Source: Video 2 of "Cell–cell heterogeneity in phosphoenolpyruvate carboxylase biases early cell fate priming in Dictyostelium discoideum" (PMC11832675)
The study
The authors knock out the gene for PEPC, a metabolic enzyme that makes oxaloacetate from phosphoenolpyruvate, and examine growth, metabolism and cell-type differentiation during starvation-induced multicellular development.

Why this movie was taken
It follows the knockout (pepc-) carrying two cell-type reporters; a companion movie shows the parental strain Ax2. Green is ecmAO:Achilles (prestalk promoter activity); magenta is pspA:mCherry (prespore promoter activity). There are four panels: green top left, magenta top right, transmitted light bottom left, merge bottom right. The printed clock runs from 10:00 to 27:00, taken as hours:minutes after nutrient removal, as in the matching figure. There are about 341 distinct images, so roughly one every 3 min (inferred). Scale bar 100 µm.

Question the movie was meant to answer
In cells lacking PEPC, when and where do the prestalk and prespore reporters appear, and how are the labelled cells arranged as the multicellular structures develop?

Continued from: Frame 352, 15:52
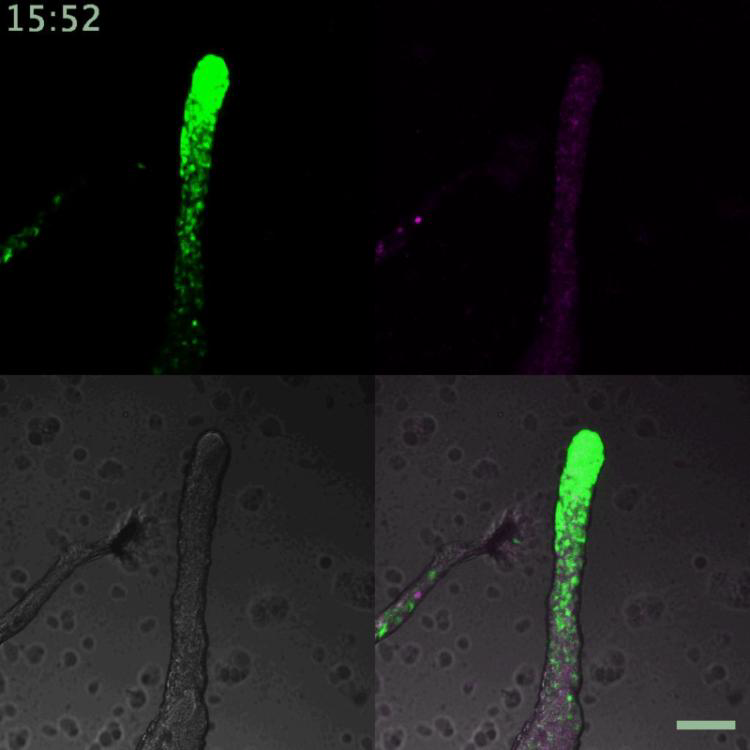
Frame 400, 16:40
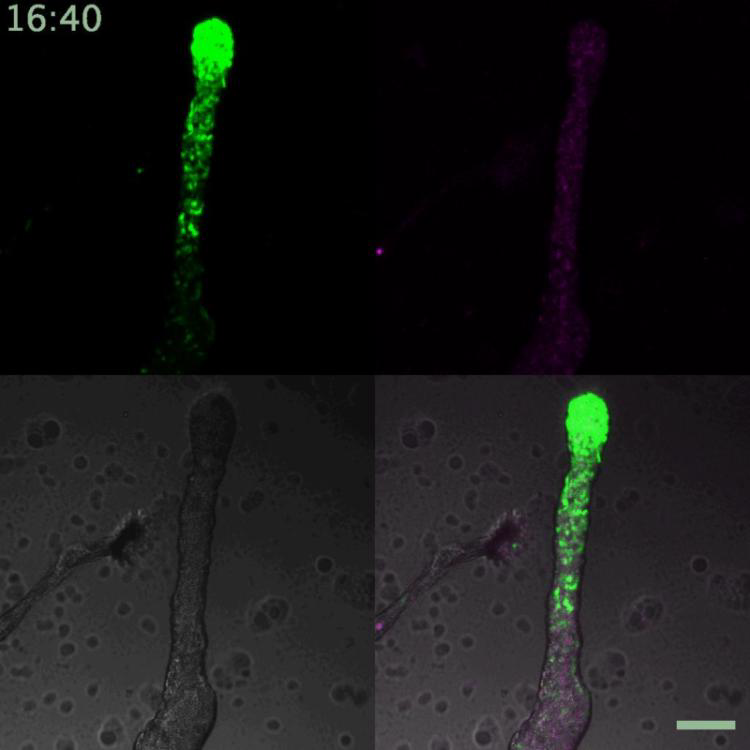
The second slug is switching from migration to a stalled, rounded-up front. Its tip slows from about 2.5 µm/min to almost no advance after about 16:20, about 65 µm in all. Cells behind keep coming: the rear limit of bright ecmAO:Achilles cells, distinct by 16:24, moves roughly 40 µm forward while the tip stands still, and a bulge builds farther back. This front-first arrest, with the head darkening and blurring in transmitted light, may mean the tip is lifting off the surface as culmination begins. No stalk is visible, so a temporary pause remains possible.

The prestalk gradient sharpens again. Saturated ecmAO cells compact into a wider, rounded cap, set off by a narrow, gappy neck from a patchy column, with dim tissue behind. Sorting is supported directly here: the bright ecmAO cell followed from the rear overtakes its dim and pspA-speckled neighbours, at about 3 µm/min against about 1 µm/min, and reaches the back of the patchy column. The dim rear is therefore not only a focal effect, though focus could add to it.

The first slug's last bright pspA:mCherry spot travels about 85 µm, leaving an almost empty, collapsing sheath. Elsewhere pspA stays weak, even in the dim rear, so prespore induction still lags.

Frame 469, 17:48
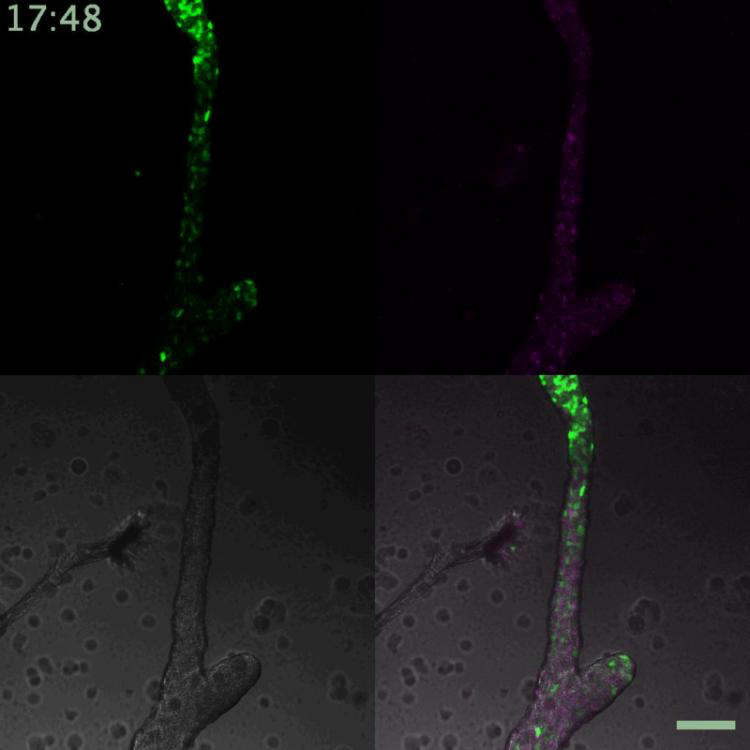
The slug is branching, with a second tip growing from its rear while the original front resumes migration. The bulge noted at 16:40 becomes a side bud by about 17:14, with ecmAO:Achilles cells already at its end. It then lengthens by roughly 65 µm in 34 min, about 2 µm/min, into a blunt finger with a patchy positive apex. In wild-type slugs, the leading tip suppresses rivals, probably through adenosine, and this inhibition appears weaker toward the rear (PMC3488011). Distance, the slow-moving rear and the front's earlier pause may have weakened that control here, letting anterior-like cells sort to a new centre, although local induction could also contribute.

The original tip moves again from about 16:44, at about 2.5–3 µm/min, before leaving view, then the front bends. The stall from about 16:20 was therefore a pause and did not begin culmination in view. Prestalk-rich tissue moves out, leaving the visible column progressively sparser in bright ecmAO cells.

pspA:mCherry remains weakly speckled through column and branch. Lower ecmAO has therefore not revealed a strong prespore zone.

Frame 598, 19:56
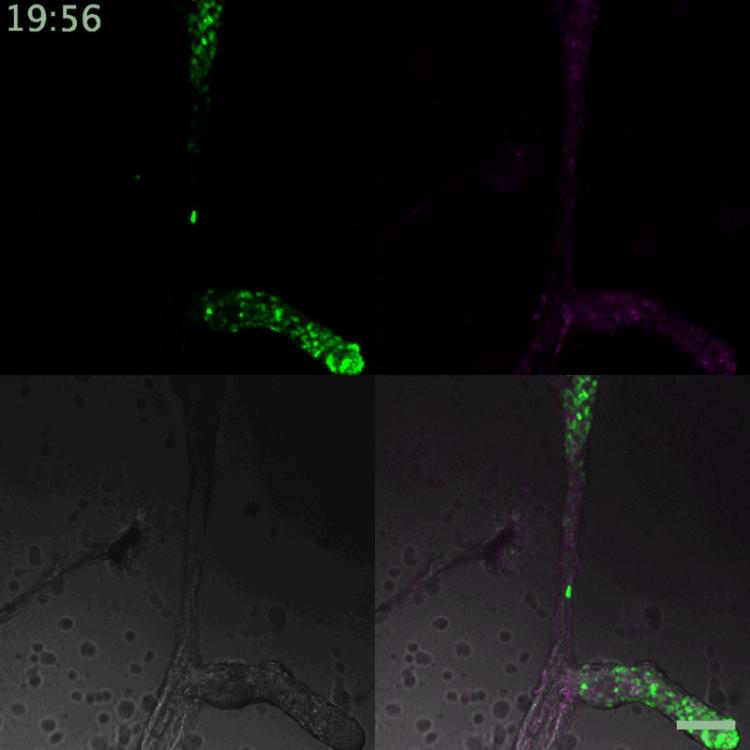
The parent slug is splitting in two as its branch becomes an independent, prestalk-led slug. The new tip advances steadily at about 2 µm/min, roughly 230 µm in all, and curves away, while the branch's rear stays at the junction. Remaining tissue drains out both ways, leaving a streaked, collapsing sheath below. One last bright ecmAO:Achilles cell passes the branch and then runs at about 7 µm/min after the original slug, over three times the new tip's speed. It may still be attracted by the old front, or simply be following the open sheath free of crowding.

The branch's patchy apex has become a compact, nearly solid ecmAO cap, with many bright cells behind it. Anterior-like cells probably sorted forward, but distinct positive spots rise from a few to about 35 and mean signal rises about fourfold, while the visible branch grows less than threefold. Some bright cells enter from the tail below, yet new expression is also likely, as when posterior slug pieces regulate and form a new tip (PMC2726288).

pspA:mCherry stays flat in the branch, at the weak level of the parent body. Emptied sheath keeps less than half of that signal, so most of the weak signal belongs to the cells, with a smaller contribution from sheath or stragglers. Clear prespore induction is still missing.

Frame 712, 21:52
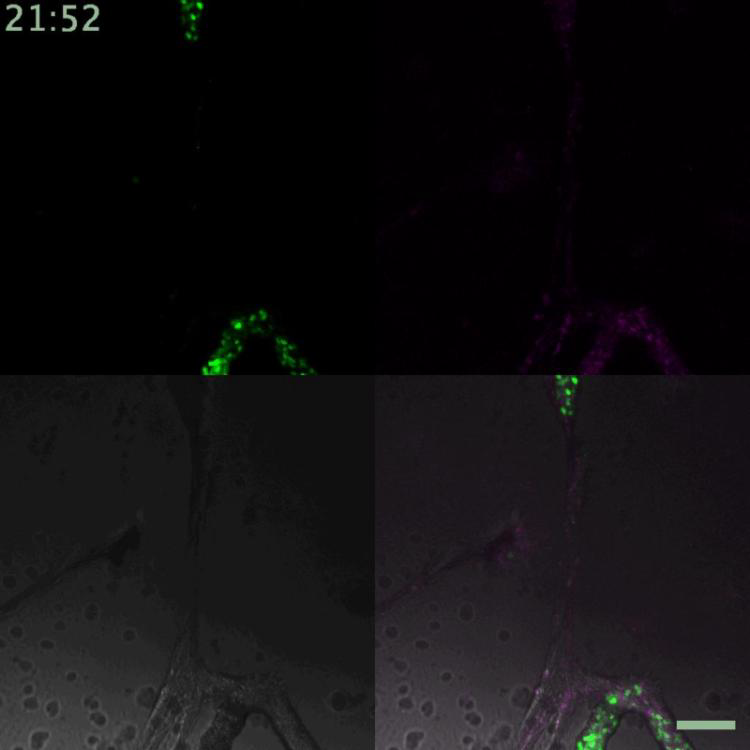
The branch slug is dividing again: its rear tissue has formed a third tip, so tail cells are repeatedly escaping the control of the leading tip. After that tip leaves view, a bulge grows from the inner side of the bend by about 20:36–20:54. A bright ecmAO:Achilles patch crowns it by 21:12, and by 21:32 it is a finger with a compact prestalk end, advancing roughly 2 µm/min. Such rapid organisation favours scattered positive cells gathering at the bud, though new expression may help. Cells at the bend now drain into both arms, vacating the old junction. Distance from the leading tip could weaken its inhibition. None of the few slugs in the companion Ax2 movie buds from its tail, but a mound of mostly Ax2 cells in the chimera movie also splits into several slugs, so loss of PEPC cannot yet be credited.

The original slug's bright straggler covers about 120 µm by 20:16, then slows as it nears the departing tail, consistent with continued attraction forward.

pspA:mCherry becomes slightly more speckled around the fork, but remains too weak to indicate clear prespore induction. No visible slug has begun culminating.

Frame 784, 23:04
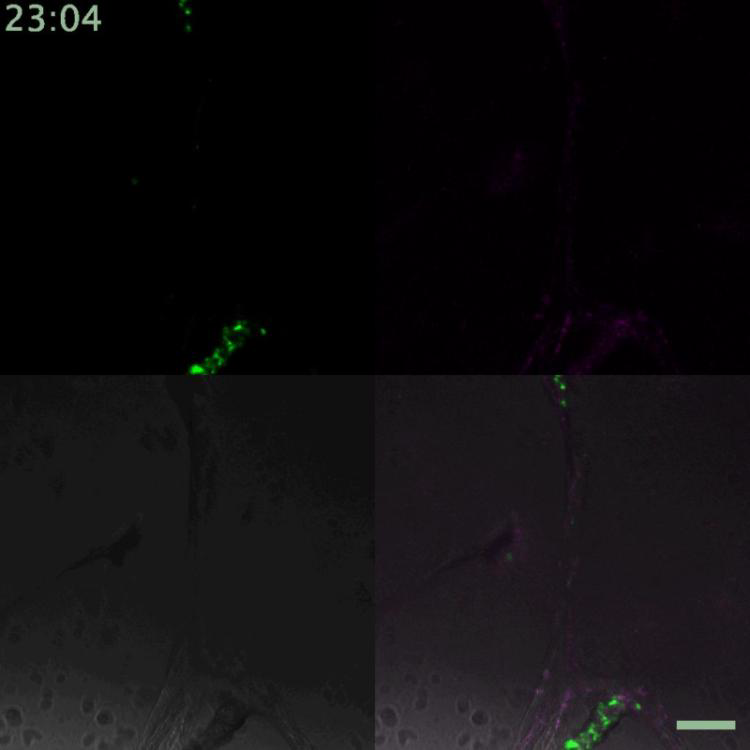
The branch slug and its newer sibling have now parted, as the tissue joining them drains in opposite directions. A gap opens in ecmAO:Achilles cells along the older slug's arm by about 22:16, and its rear then leaves view by roughly 22:40 at 1.5–2 µm/min. In the sibling's arm, labelled cells retreat only about 35 µm from the bend over the whole interval, though the column narrows. One bright cell or small group lingers at the bend, perhaps weakly attracted by either tip. Cells at the junction were thus probably divided by which tip's signal dominated locally.

The original slug's tail thins to a few ecmAO cells while its end barely shifts, so cells are leaving past a lagging rear.

Weak pspA:mCherry still outlines the arm after most ecmAO cells have left. This strengthens the reading that some of it is sheath-associated background or stragglers, with no clear prespore induction. The third tip itself is out of view, so its fate cannot be judged.

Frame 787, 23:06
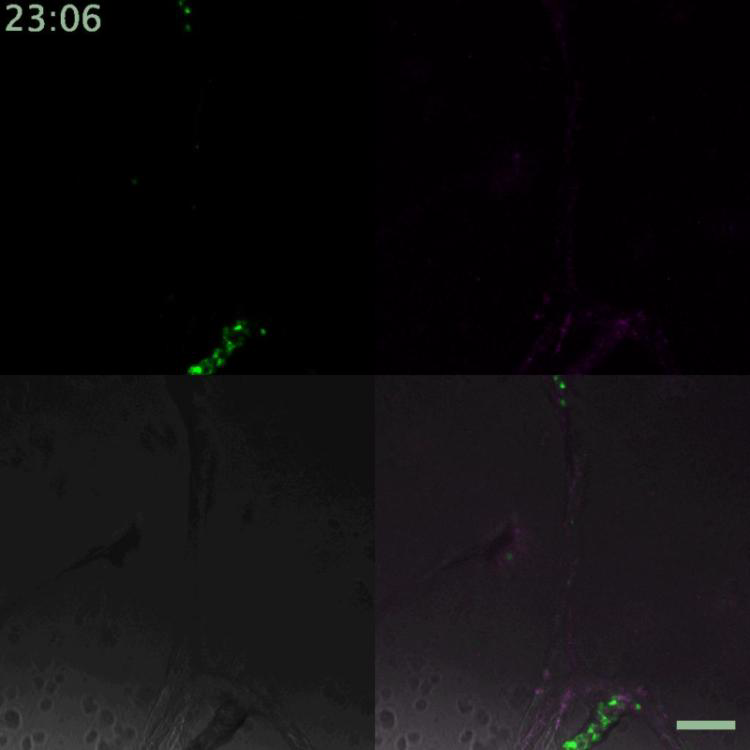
The system has not visibly changed in these two minutes, as expected: even tissue moving at the usual 2 µm/min would shift only about 4 µm, less than a cell's width. The ecmAO:Achilles cells in the sibling slug's arm keep nearly the same positions, and the bright cell or small group at the bend has neither joined the column nor moved toward the older slug. The original slug's last few labelled tail cells also stay put to within a few micrometres, consistent with its lagging rear. So there is no burst of movement at either end, though so short an interval cannot separate a true pause from slow drainage.

pspA:mCherry remains weak along the sheaths and around the fork. Its small differences are no larger than frame-to-frame flicker, so prespore induction is still not evident in the tissue in view, and the third tip remains out of sight.

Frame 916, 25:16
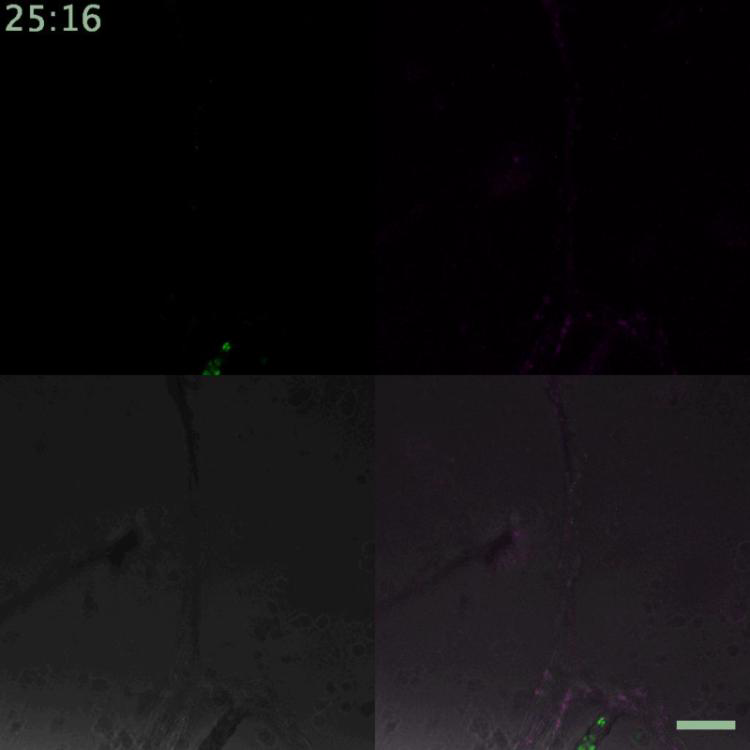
The sibling slug is draining its tail from the old bend, but the last cells leave slowly. Its ecmAO:Achilles column thins and becomes gappy while its rear end creeps only about 20 µm by 24:10. That end then holds until about 25:00, and withdraws roughly another 20 µm by 25:16. Cells further forward thus pull out before the stragglers, which may be weakly chemotactic or slowed by the sheath. The bright cell left at the bend moves to the column's rear by about 24:10 and then can no longer be told apart, so it probably joined the sibling. A dim positive cell remains on the older slug's side.

The original slug's last labelled tail cells leave view by about 24:00, and the empty sheath then narrows, probably collapsing.

Around the fork, diffuse pspA:mCherry fades as the column drains, while edge speckles persist. Most of the weak signal therefore left with the cells, and a smaller part belongs to sheath or debris. No strong prespore zone or fruiting body is visible here, but the tips are out of view.

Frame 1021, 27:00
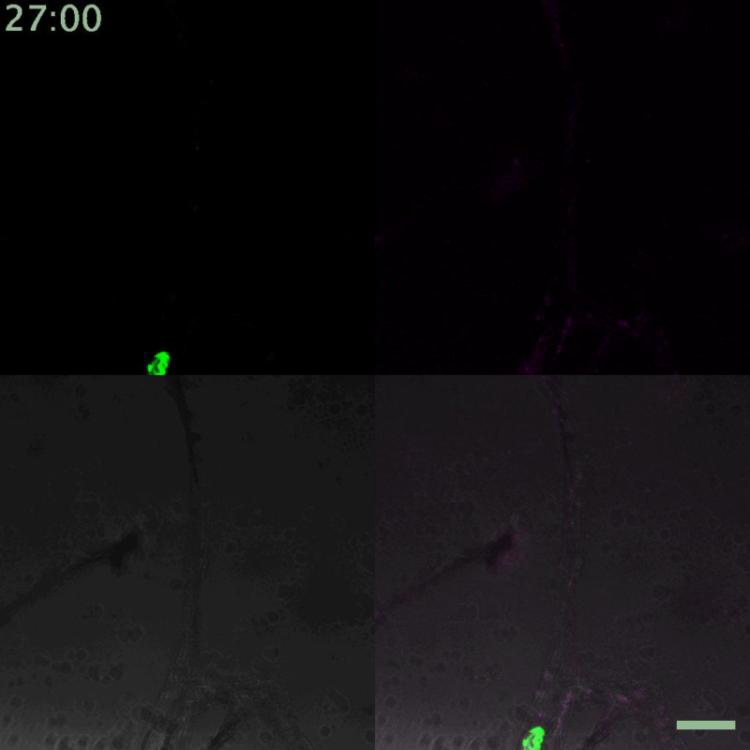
A new prestalk-rich front approaches the old fork just as the sibling slug finishes leaving it. The sibling's last ecmAO:Achilles cells withdraw at about 1 µm/min, stretched into a thin file, and are out of view by 26:08. From about 26:24 a compact, nearly saturated ecmAO cluster comes the opposite way beside the emptied sheath, also at about 1 µm/min. Its dense packing and leading position suggest a slug tip, perhaps the sibling or older slug turning back, or an unrelated neighbour. By 27:00 it is slightly lobed, but its body is out of view, so slow migration and early culmination cannot be separated.

The cluster carries only faint pspA:mCherry, and weak signal persists along vacated sheaths. Over 17 h these knockout cells sorted prestalk tissue and re-formed tips, yet showed no strong prespore zone in view. In the companion Ax2 movie the same reporter saturates across slug bodies by about 11 h. This fits strongly weakened prespore induction rather than an insensitive reporter, though unequal expression of the construct or display scaling cannot be excluded from the movies. No fruiting body is visible; none forms in view by 24 h in the Ax2 movie either, so its absence says little about PEPC.

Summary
Starved Dictyostelium cells aggregate by cAMP chemotaxis, then prestalk cells gather at a tip that leads the prespore-containing body. These PEPC-lacking cells completed the prestalk half of that sequence without a visible prespore half. At 10:00 they were in streams and tipless mounds with only scattered strong ecmAO:Achilles cells. By 11:32 ecmAO cells were numerous and concentrated at a tip, most simply by sorting, although local induction could contribute. By 13:32 slugs were advancing at roughly 2–3 µm/min with dense prestalk fronts and mosaic bodies. The best-followed slug stretched as its front outran its rear, and its zones sharpened and softened (clear cap 14:12, three densities 15:24, gradient 15:52). It stalled from about 16:20 to 16:44, then resumed. A side bud from its rear (17:14) became a separate prestalk-led slug (19:56), which itself formed another tip (about 21:12–21:32). Cells drained in opposite directions and left collapsing sheaths. A compact ecmAO cluster entered late and remained at 27:00. No fruiting body appeared in view, nor does one by 24:00 in the Ax2 movie.

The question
The prestalk answer is clear: ecmAO:Achilles appears in scattered cells at 10:00, spreads by 10:46, and concentrates at tips from 10:32–11:32. It then forms packed caps with sparser positive cells behind. Its territory is large: about 88% of the first slug's area at 12:50 exceeds a cutoff passed by about 40% of Ax2 slug area. pspA:mCherry is weak and speckled at 10:00 and stays near that level, often body-biased but without a strong zone, apart from isolated bright cells such as that at 15:04. Ax2 aggregates start equally weak at 8:00, rise nearly fourfold by 10:00 and saturate in slug bodies by 11:00. Emptied sheaths keep less than half of the cell-associated signal. The contrast therefore supports strongly reduced prespore induction with an expanded prestalk programme, provided reporter load and display settings match. In the chimera movie, knockout cells scattered among a majority of Ax2 cells also collect at tips, so the prestalk bias persists in a mostly normal aggregate. There is a precedent: autophagy mutants lose cAMP induction of pspA but show enhanced prestalk induction (PMC6598861). Whether PEPC acts through a related metabolic route is unknown.

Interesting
1. Slug tails twice formed new tips and split away (17:14–19:56; 20:36–23:04). Tip dominance may be weak or short-ranged, and the slow rear may escape it. I am confident of the branching, but unsure that PEPC loss causes it: no slug followed in the Ax2 movie does this, yet a mostly Ax2 chimeric mound also splits into several slugs. Slugs lacking DIF-1 also break up, and their rear forms a new tip (PMC2726288). Branching could be counted in Ax2, knockout and rescued cells, with DIF-1 added and cAMP waves imaged by a FRET sensor.

2. The first branch gained ecmAO cells along its length although its source tissue was sparse (17:48–19:56). Positive spots rose from a few to about 35 and mean signal about fourfold, while pspA stayed flat. Body cells may be switching on the promoter, perhaps because prespore commitment is weak. Confidence is moderate, since bright cells also entered from the tail. Photoconverting ecmAO-negative cells, then tracking them, would separate conversion from sorting.

3. A bright ecmAO cell ran forward at about 2–3 µm/min through tissue moving nearer 1 µm/min (15:24–16:40), and a lone straggler reached about 7 µm/min in an emptied sheath (19:38–20:08). This is direct evidence that a prestalk cell can outrun its neighbours, but rests on few cells. Dense single-cell tracking in both strains would show whether strongly ecmAO-positive cells are faster, better directed or less adhesive.

